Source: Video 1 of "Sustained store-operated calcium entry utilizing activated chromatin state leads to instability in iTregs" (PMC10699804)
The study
The authors compare mouse conventional CD4 T cells (Tconvs), thymus-derived regulatory T cells (tTregs) and regulatory T cells induced in vitro (iTregs). They examine calcium signalling after T cell receptor stimulation, chromatin accessibility, and how stable each regulatory cell type is.

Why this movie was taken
It is one of three matching movies, one per cell type; this one shows Tconvs. The cells were sorted (Foxp3-RFP negative), rested for 1 day, loaded with the calcium dye Fluo-4 AM (green, brighter when cytoplasmic calcium rises) and activated with anti-CD3 and anti-CD28 in a confocal dish. Single panel. Recording began 50 min after activation and lasted 600 s, one image every 10 s according to the caption (the methods give 6 s for 20 min). The file has 91 frames, about 73 distinct, so some are probably repeats. No clock or scale bar is visible in the supplied frames, and no scale is given.

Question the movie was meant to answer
What does calcium do over time in individual Tconvs at this stage after activation, and does it differ from cell to cell?

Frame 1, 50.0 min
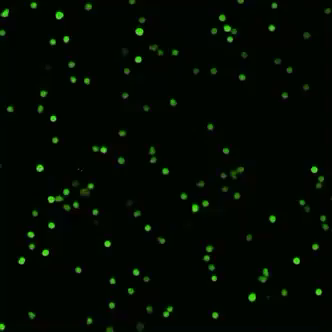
These are conventional CD4 T cells, responding to anti-CD3, which engages the T cell receptor complex, and anti-CD28, which supplies costimulation. In T cells generally, the receptor acts through Lck and ZAP-70 to activate PLCγ1, whose product IP3 releases calcium from the ER. STIM1 senses the emptied store and opens Orai1 channels in the plasma membrane, while SERCA and PMCA pumps clear the cytoplasm. The balance of entry and clearance can give a plateau, oscillations or isolated spikes, and lasting elevation keeps calcineurin active and NFAT in the nucleus, where it helps drive genes such as IL-2.

At 50 minutes the first release should be long over, so the movie probes the later phase, which depends on calcium entry. The roughly one hundred cells are mostly round and separate, with a few pairs and small clusters, so most are probably being driven by antibody rather than by contact with neighbours. Fluo-4 already differs widely between them: some cells are intense, many intermediate and a few barely detectable, even side by side. That fits cells holding different calcium levels or caught at different points of a fluctuation, but uneven dye loading, focus or cell health could look the same. Only each cell's change over time can separate these.

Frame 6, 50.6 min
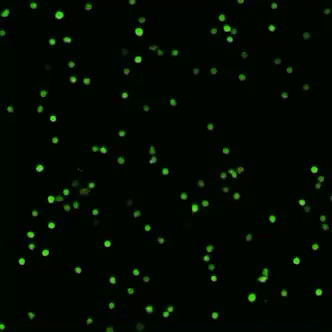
A few Tconvs are firing separate calcium rises while most of the population holds steady. Fluo-4 brightens in turn in a solitary cell, then in another lone cell and one member of a small clump, then in one of a pair, and finally within another cluster. Each rise takes about one frame interval and mostly persists; the first may be starting to fade. The dim partner in the pair does not follow, so the trigger appears to act within single cells, and lone cells firing shows that visible contact is not required.

Dye loading cannot change this fast, and a focus shift would affect neighbours too, so these are probably real calcium rises. Renewed IP3-driven store release followed by Orai1 entry would fit, though Fluo-4 cannot tell the two sources apart. Most bright cells stay bright and dim ones dim, consistent with plateaus and quiet baselines, but loading could still explain those fixed differences.

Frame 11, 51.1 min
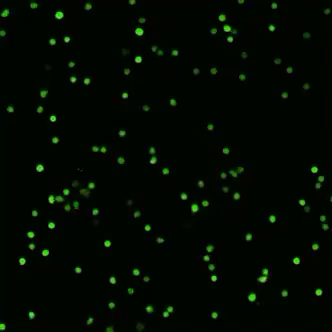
Calcium clearance now becomes visible. In a close side-by-side pair, a Tconv that had been bright since the recording began loses about a quarter of its Fluo-4 and ends near its partner's level. A cell in the small cluster, which had just fired, stays bright briefly, then falls to roughly two thirds of its peak over about 25 s. That earlier rise was therefore transient, whereas the cell that fired beside a faint partner has kept its raised level throughout. A fast rise and slower fall would fit a burst of store release and Orai1 entry that then closes down while SERCA and PMCA pump calcium out, but Fluo-4 cannot show which step ends it.

Meanwhile, other cells begin to fire. One solitary Tconv doubles its signal over about 20 s and stays elevated, the lower cell of a vertical pair jumps at the start and also stays up, and another isolated cell brightens only at the end. Rises and falls in separate cells at different times argue against a shared cue or focus drift. No cell has clearly fired twice, so these are spikes rather than demonstrated oscillations. Most of the population still holds its level.

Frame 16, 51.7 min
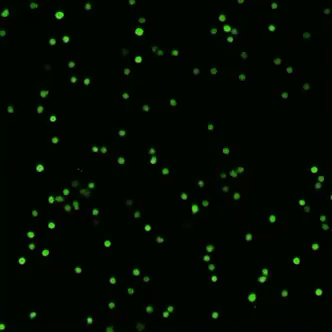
Individual Tconvs keep switching calcium entry and clearance on their own schedules, and neighbours can now be seen moving in opposite directions. In one close pair, one cell's Fluo-4 rises over about 10 to 20 s and then stays raised, while its partner drifts slightly down. A faint cell beside a very bright one in the small upper cluster also brightens late in the interval, so at least some dim cells are loaded with dye and can respond; their earlier dimness was partly low calcium.

Elsewhere, a solitary Tconv fades gradually over about 40 s, and a dim cell next to a small cluster also declines. These falls are slower than the rises, as expected if channels open quickly and pumps then remove calcium, although slight focus changes could contribute. Clearance can also be abrupt: the solitary cell that fired first, near 50.1 min, holds its raised level for more than a minute and then loses about a quarter of it within roughly 15 s. The steady majority probably balances Orai1 entry against pumping, or sits at baseline, but without calibration the two cannot be separated. I still see no clear repeated firing in one cell.

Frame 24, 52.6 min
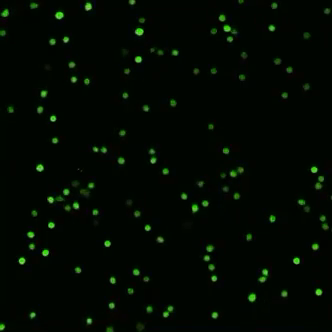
A Tconv fires for a second time, so repeated firing in one cell is now visible. The middle cell of a small row of three, the cluster cell that first spiked near 50.6 min, jumps again at about 51.8 min within about one frame interval. Its Fluo-4 stays high for roughly 20 s, then falls about halfway back by the end, while its two neighbours stay dimmer. Orai1 entry may be tapering against the pumps rather than stopping outright. The first spike came with an irregular outline and the second with a rounder one, so shape may add a little to the difference, but a jump this large and fast is probably renewed calcium entry.

A dim solitary cell near the edge of the field brightens strongly over about 20 s from about 52.0 min and is still raised at the end, and a cell in the crowded group jumps to a raised level late. These add to the evidence that low Fluo-4 can mean low calcium in a responsive cell. The cell that fired beside a faint partner near 50.5 min now fades, so its raised state lasted about a minute and a half, far longer than the spikes in the row. Most cells hold steady.

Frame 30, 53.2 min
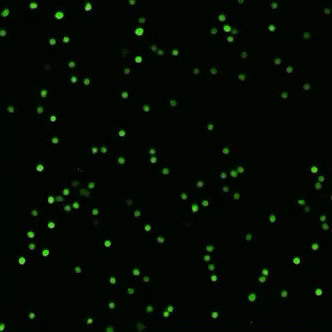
Individual Tconvs keep opening calcium entry independently, and several rises fall in this interval. A solitary cell in the middle of the field holds low Fluo-4, then brightens by more than half over about 25 s and is still climbing at the end. At nearly the same time a dim cell at one end of the row of three brightens too, to a lower level, and stays up. That cell had been equally bright near 50.8 min before fading, so it is a second cell to raise its calcium twice. The two are far apart, and cells nearer to each change little, so the overlap is probably coincidence. Near the edge of the field, a solitary cell that had faded earlier rises by about 70% within some 15 s, returning above its starting level. Another lone cell rises more gradually.

Clearance runs alongside: one isolated cell dims early, within about 10 s, and then stays low, so not every fall is slower than the rises. Orai1 entry has probably dropped there while the pumps keep working, though slight movement out of focus could contribute. Rises that hold for tens of seconds suggest continuing entry rather than brief store release alone. Most cells do not change.

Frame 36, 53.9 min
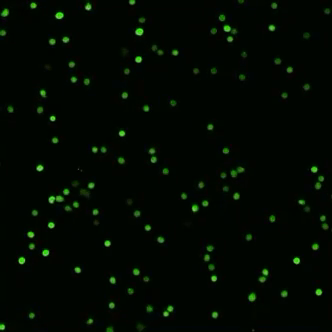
Individual Tconvs keep raising cytoplasmic calcium, and one rise now comes with a change in cell contact. In the crowded group, a dim cell beside a very bright one nearly doubles its Fluo-4, mostly over about 25 s from 53.3 min, and is still near its peak at the end. At about the time the rise begins, its bright partner changes shape and shifts slightly toward it, and the two end up touching more closely. Contact might have helped trigger the rise, but an antibody-driven rise that happened to coincide is just as possible, since other Tconvs far away brighten over the same period and stay up without any such approach. In each, continuing Orai1 entry probably holds calcium up.

Just below the group, a barely detectable cell appears within about one frame interval, stays visible for roughly 20 to 30 s and then begins to fade. This could be a calcium transient in a poorly loaded cell, or a cell drifting through focus. Most other Tconvs hold their levels, although a bright lone cell continues a gradual decline that has taken away about a third of its signal since 52 min, probably as entry falls below pumping.

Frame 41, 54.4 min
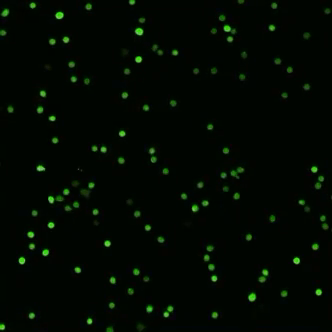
Several Tconvs now fire for a second time, widely separated in the field. A solitary cell that spiked near 50.2 min jumps again in the last 10 s or so, another that first rose near 51.1 min does the same, and the cell at the end of the row of three rises once more. Receptor signalling that repeatedly reopens Orai1 entry, in each cell on its own schedule, would explain this. In a separate close pair, the dimmer cell brightens over about 20 s and overtakes its partner, which dims slightly towards the end. One cell in a short chain also brightens, out of step with its neighbours.

Clearance overtakes entry in the crowded-group Tconv that had risen beside its very bright partner. Its Fluo-4 falls over about 30 s to near its dim neighbours, so its raised state lasted only about a minute in all. The partner stays bright and narrows, and their contact may loosen slightly. That leaves a link with contact possible but unproven, since falling Orai1 entry against continued pumping would look the same.

A persistently bright solitary Tconv pushes out a short protrusion, probably by actin remodelling, with no clear calcium change alongside. Most cells hold their levels.

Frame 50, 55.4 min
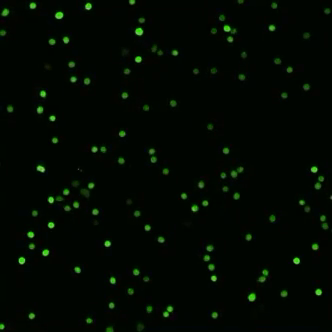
Calcium clearance is the more visible process in this interval, again cell by cell. In one close pair, the brighter Tconv loses about a third of its Fluo-4 over nearly a minute, with brief partial rebounds, and ends below its partner, which brightens slightly, so the two trade places. The solitary cell that had just fired its second spike falls back within about 20 s, and several other solitary cells dim, some gradually, consistent with Orai1 entry falling below pump capacity. Bleaching or a field-wide focus change is unlikely to explain this, because most neighbours hold steady and one lone cell near the edge brightens sharply from about 55 min and stays raised. That is the cell that rose strongly at 52 min and then cleared, so it has now gone through a full cycle of rise, fall and renewed rise.

In the crowded group, the very bright cell rounds up while its formerly rising neighbour stays dim. The bright cell's calcium therefore stays high without extending to the cell beside it.

The bright Tconv that had pushed out a protrusion draws it into a broader, oblong body, probably through actin remodelling, while its Fluo-4 stays high.

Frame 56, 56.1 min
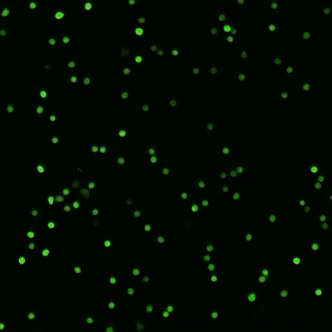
Several Tconvs raise their calcium a second time within this interval. In the crowded group, the dim cell beside the very bright one, which rose and then fell back earlier, brightens again by about 55.9 min and stays modestly raised, probably through renewed Orai1 entry. Its partner elongates at about the same time, so contact remains a possible trigger, but a change in the dim cell's shape or focus could add to the signal.

Elsewhere, repeats come without any visible change in contact. The lower cell of a vertical pair, which first jumped near 50.7 min and then slowly cleared, rises again by more than half over about 20 s, then partly fades while its partner holds steady. The solitary cell in the middle of the field, raised since 53.3 min but partly cleared, returns to its earlier peak. The dimmer member of the side-by-side pair rises again too and is still raised at the end. A dim lone cell also doubles its signal within one frame interval and then fades. These rises start at different times, so they share no obvious trigger.

The bright oblong Tconv stays compact without losing its high Fluo-4, so its shape change is not tied to a visible calcium change. Most cells hold steady.

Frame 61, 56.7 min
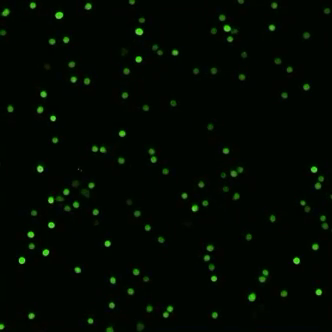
The middle Tconv in the row of three fires again, its third clear spike. Its Fluo-4 rises by about two thirds within 20 s and holds its level, while both neighbours stay dimmer, so Orai1 entry probably exceeds pumping in that cell alone. With spikes near 50.6, 51.8 and 56.5 min, the gaps are uneven, which suggests repeated but irregular firing.

Calcium clears from the crowded-group Tconv that had risen twice. Its signal falls within about 10 to 20 s and then stays low, so its second rise was also brief. The cell flattens and becomes irregular as it dims, so shape or focus may contribute in this one. Its very bright partner rounds up without losing signal, which again suggests that each cell controls its own calcium.

The lower member of a pair near the edge of the field brightens modestly, while its partner holds roughly steady. In a short chain, one cell loses about a third of its signal, probably as entry falls below clearance. A different pattern is also emerging: a dim solitary cell near the edge has been climbing slowly since about 53 min and has now nearly doubled, as if entry only slightly exceeds pumping. Most Tconvs keep their levels.

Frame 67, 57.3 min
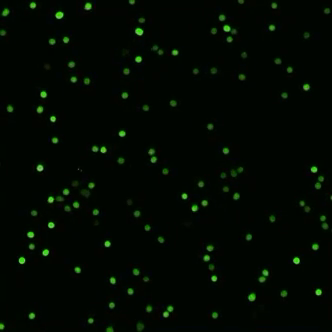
The middle Tconv in the row of three now clears its calcium. Its Fluo-4 halves over about 30 s to the level of its two neighbours and stays there, so the rise noted at 56.7 min was a transient lasting only tens of seconds, as its earlier spikes were. Orai1 entry has probably dropped while SERCA and PMCA keep pumping.

As that cell falls, one Tconv in a distant side-by-side pair jumps within about one frame interval, then holds its level to the end while its partner stays lower. It was already raised at 54.4 and 56.1 min and fell back at least partly after each, so it too is firing repeatedly, at roughly one to two minute gaps. The solitary cell near the edge continues its slow climb and has reached about two and a half times its starting signal, with no spikes on the way and without its neighbours following. A gradual excess of Orai1 entry over pumping would explain it, though rising dye signal from a slow shift into focus cannot be fully excluded. One cell in the vertical chain brightens more modestly.

The crowded-group cell that dimmed earlier stays low beside its bright partner. Most other Tconvs hold steady.

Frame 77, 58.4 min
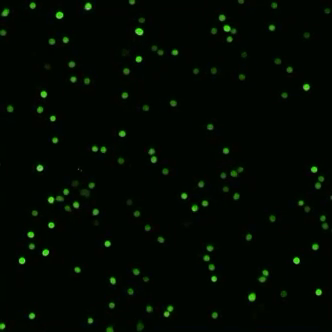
The middle Tconv in the row of three opens calcium entry again, less than a minute after it cleared. Its Fluo-4 doubles over about 30 s from around 57.6 min and then eases slightly, while its two neighbours change little and its shape holds. This is its fourth spike, and the gaps between them range from about one to nearly five minutes, so the firing is repeated but not regular. A likely cause is renewed receptor signalling that empties the ER store and reopens Orai1 channels, though Fluo-4 cannot show the source.

At almost the same time, the dim third cell in the vertical chain brightens over about 40 s, regaining the level it lost after 56 min, but its immediate neighbours do not rise. The overlap with the distant row is therefore probably coincidence. The solitary cell near the edge ends its slow climb and levels off at about three times its starting signal, so entry and pumping have probably come back into balance there at a higher calcium level.

In the side-by-side pair, the brighter cell falls close to its partner's level as pumping overtakes entry. Another solitary cell, lying between two persistently bright ones, loses nearly half its signal, while most others hold steady.

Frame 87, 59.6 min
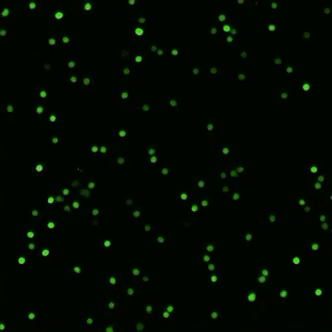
One Tconv fires a strong calcium rise late in this interval while nearly all the others hold their levels. The solitary cell between two persistently bright ones, which had faded over the previous minute, stays low until about 59.3 min and then brightens nearly threefold within about 15 s without moving. The bright cells on either side do not change, so a focus or illumination shift is unlikely. Its recent dimness was therefore at least partly low calcium, with the cell still able to respond almost ten minutes into the recording. Renewed receptor signalling that releases ER calcium and opens Orai1 probably drives the rise, but whether it becomes a spike or a plateau is not yet visible.

The middle Tconv in the row of three loses about a quarter of its signal, so its fourth rise also looks transient, as pumping overtakes entry. The dim cell beside it at the end of the row shows a brief rise of its own near 58.9 min and clears within about 30 s. A solitary cell in the upper half also dims. The quiet majority shows that, at any one time, only a few cells are changing calcium.

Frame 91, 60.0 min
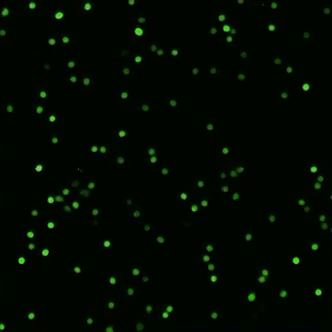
Almost every Tconv holds its calcium steady over these last 25 s or so, bright cells and dim ones alike. The late riser is already clearing: its Fluo-4 falls by nearly a fifth from its peak by 60.0 min, though it remains about twice as bright as before it fired. Pumping has probably begun to overtake Orai1 entry, as in a spike rather than a held plateau, but the movie ends before the fall is complete. The middle cell in the row of three stays low after its fourth rise. A dim Tconv just below that row brightens modestly in the final frame, but its patchy signal may be compression, so I would not count it as firing.

Over the ten minutes, this movie shows strong cell-to-cell differences. Few cells change at any one moment, yet about half made at least one rapid rise of a quarter or more, and about a fifth did so at least twice, unsynchronised and unevenly spaced. Others changed slowly over minutes, and roughly a quarter stayed within 30% of their lowest level throughout. Because Fluo-4 is uncalibrated here, the steady cells' different levels cannot be read as different calcium concentrations.

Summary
Tconvs stimulated through CD3 and CD28 set cytoplasmic calcium, reported by Fluo-4, by balancing ER release and Orai1 entry against SERCA and PMCA pumping. That pathway is known from other work; this movie shows only its net result. Within any one minute most of the roughly 110 measurable cells held nearly steady, at very different levels. Over the whole ten minutes, however, about half made at least one rise of 25% or more within about 30 s, about a fifth did so twice or more, and only about a quarter stayed within 30% of their lowest level. Many rises took 10 to 30 s; raised states then lasted from about 20 s to minutes. The middle cell in the row of three fired near 50.6, 51.8, 56.5 and 58.1 min. A cell near the field edge rose at 52.0, cleared by 54.5 and rose again at 55 min. A lone cell in mid-field rose at 53.2, partly cleared by 55.4 and returned to its peak by 56.1 min. A few cells instead changed slowly: one dim solitary cell climbed threefold between 53 and 58.4 min, and one bright lone cell lost about half its signal between 52 and 55 min and stayed low. Steady bright cells lost only about 5%, so bleaching is minor.

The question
Largely answered for this field. Calcium behaviour clearly differs between Tconvs: some stay steady while others spike, fire repeatedly, hold plateaus or drift. The rises are not synchronised, and adjacent cells are no more alike in their timing than distant ones. The steady differences are less informative, since uneven loading of this uncalibrated dye could produce them. Firing repeats in individual cells, but the gaps in the best case run from about one to nearly five minutes, so regular oscillation is not demonstrated. Durations assume that the file spans 600 s; it holds 73 distinct images, which does not match either stated interval, so absolute times may be off. The companion tTreg movie, measured the same way, shows almost none of these rises, so focus or compression alone is unlikely to create them. The iTreg movie lies in between, although cell movement may contribute there. With one field per cell type this is suggestive only, and an unstimulated control would be needed to exclude spontaneous activity.

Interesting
First, repeated spikes, minutes-long elevations and slow climbs coexist. In a T cell line, one round of calcium elevation was too little to activate NFAT, while a second identical one produced a robust response (PMC9942117), so cells that fire repeatedly here could differ in gene activation from those that fire once. I am confident of the different patterns, not of their meaning. Longer ratiometric imaging with an NFAT reporter would test this. In anti-CD3-stimulated Jurkat cells, CRAC channel entry is the main contributor to oscillations (PMC10641176), so an Orai1 blocker should silence the repeats if the same holds here.

Second, touching or adjacent cells changed independently, as in the row of three, suggesting that each cell's own signalling sets its calcium. I am fairly sure of the independence, but contact may have helped trigger the crowded-group rises. Imaging isolated cells against cells paired in microwells would compare their firing rates.

Third, the cells barely migrated, yet one bright cell extended a protrusion near 54.4 min and rounded up again without a clear calcium change. In migrating human T cells, pauses coincide with calcium signals (PMC5747518), but here the dim cells also stayed put, so simple attachment may explain it. I am sure of the shape change only. Actin and calcium co-imaging, with and without calcium chelation, would test a link.

